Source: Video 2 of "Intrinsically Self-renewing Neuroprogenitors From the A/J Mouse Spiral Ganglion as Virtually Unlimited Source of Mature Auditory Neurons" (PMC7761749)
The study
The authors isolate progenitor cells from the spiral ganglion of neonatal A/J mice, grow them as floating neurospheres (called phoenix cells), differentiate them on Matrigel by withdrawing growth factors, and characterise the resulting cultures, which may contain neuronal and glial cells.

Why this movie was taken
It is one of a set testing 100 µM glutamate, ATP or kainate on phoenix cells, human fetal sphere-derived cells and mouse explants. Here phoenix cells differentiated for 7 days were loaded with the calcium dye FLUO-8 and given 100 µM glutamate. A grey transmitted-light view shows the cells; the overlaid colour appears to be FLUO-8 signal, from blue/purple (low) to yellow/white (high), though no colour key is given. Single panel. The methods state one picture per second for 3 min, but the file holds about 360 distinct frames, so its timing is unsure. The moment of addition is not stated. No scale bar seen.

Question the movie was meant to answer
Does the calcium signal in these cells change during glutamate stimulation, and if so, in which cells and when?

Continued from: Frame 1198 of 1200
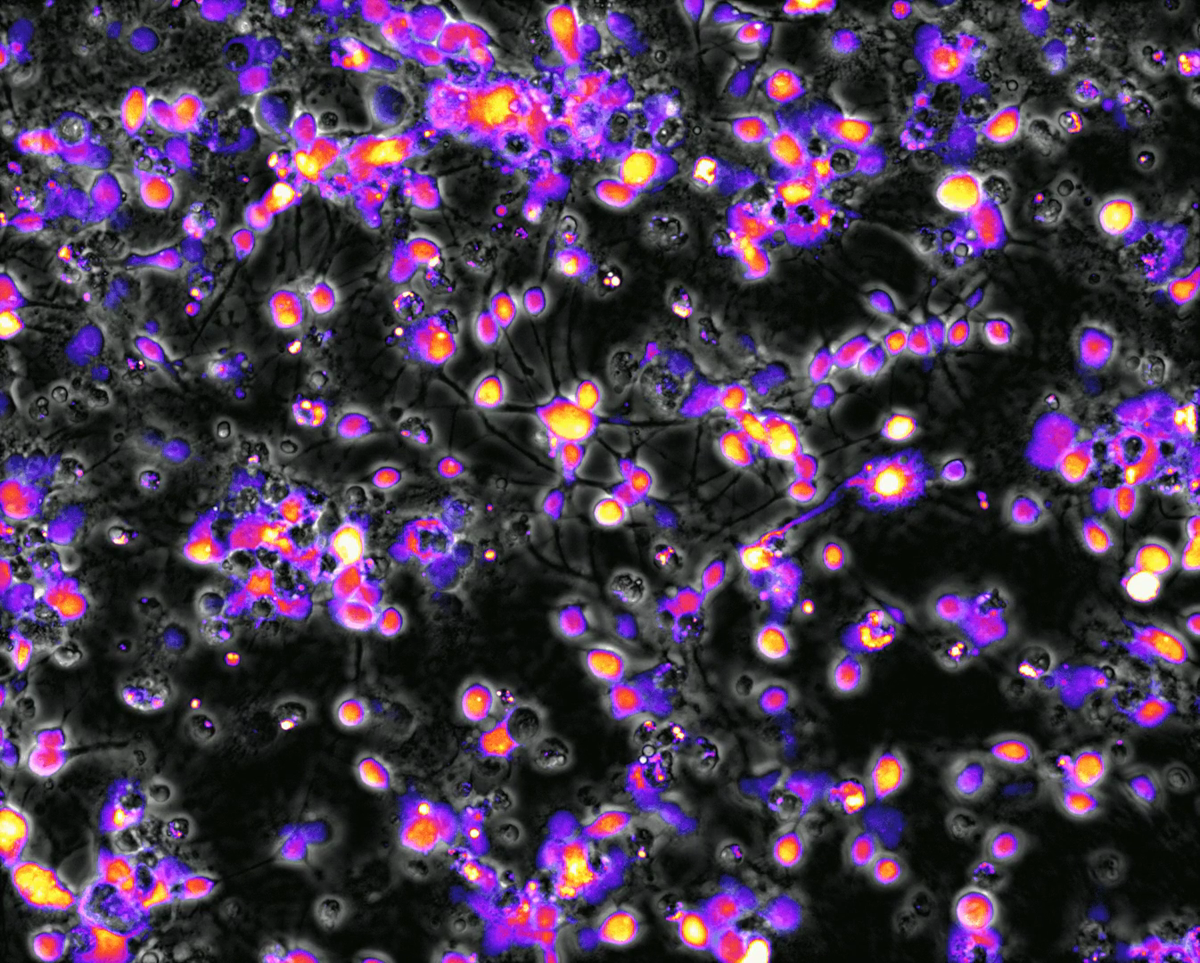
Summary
This culture contains small, process-bearing, neuron-like somata among broad, thin cells that may be glia. Glutamate could raise their calcium through ionotropic receptors and voltage-gated channels, or through metabotropic store release. FLUO-8 stayed low through frame 350, fading about seven percent. Calcium rose from frame 351 in right and lower cells, at 401 in central cells including the hub, and at 451 to 551 in upper and left cells; by 613 most intact cells had responded. Most stayed high to frame 1198. About one in seven lost a third or more of its gain, notably in the upper-right cluster (falling from about 551) and parts of the middle-left cluster. Sustained entry, slow clearance or ATP signalling could hold the plateau; none was tested.

The file contains only 24 pictures, each held for 50 frames. At the stated one per second they cover about 24 seconds; spread over three minutes, they are seven to eight seconds apart. Durations in seconds, fast waves and oscillations are therefore unresolved.

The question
Partly answered. Calcium signal clearly changes: low through frame 350, rising in successive pictures from 351 to 551, then mostly held. New responders appear progressively from lower right to upper left, as glutamate arriving across the dish would give, although adjacent cells can differ by several pictures. Responders include the hub, compact somata and broad, thin cells. The small chain rises modestly and then creeps up, as does the rounded cell to its right, which has no sharp onset. Which cells are neurons or glia, and whether glutamate caused the rise, remain unproven without an addition mark, vehicle control, blockers or identity markers. Companion recordings of phoenix cells help: with ATP many cells rise and then decline, whereas with kainate no comparable rise appears. If kainate did reach those cells, AMPA and kainate receptors are unlikely to carry this response alone, and metabotropic or NMDA receptors become stronger candidates.

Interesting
First, some cells respond very late. A small lower-right soma is weak at 613 and strong by 851, and an oval soma above the hub first appears at 751, seven pictures after its neighbours. They may have a high threshold or be driven by neighbours' ATP. I am confident of the delay, not the cause; apyrase or P2 receptor blockers, with fast perfusion, would test it.

Second, the spiky-edged cell's labelled area nearly doubles between 401 and the end, without a sharp onset. Over the same time, the labelled stretch of a nearby process lengthens from a responding soma toward it. This could be slow calcium entry, failing calcium control, or a uniform rise that crosses the display cutoff later where the process is thinner. I am confident of the brightening and unsure of its meaning; a ratiometric dye plus a membrane-integrity dye would help.

Third, broad responders in several clusters surround dark, granular, rounded bodies. They may be glia-like cells engulfing dying neighbours, as glia in other animals engulf neuronal fragments (PMC8079151). This is a guess, since the bodies could lie on top, and one granular body clearly drifts free over a soma; confocal stacks with glial and lysosomal markers would decide.

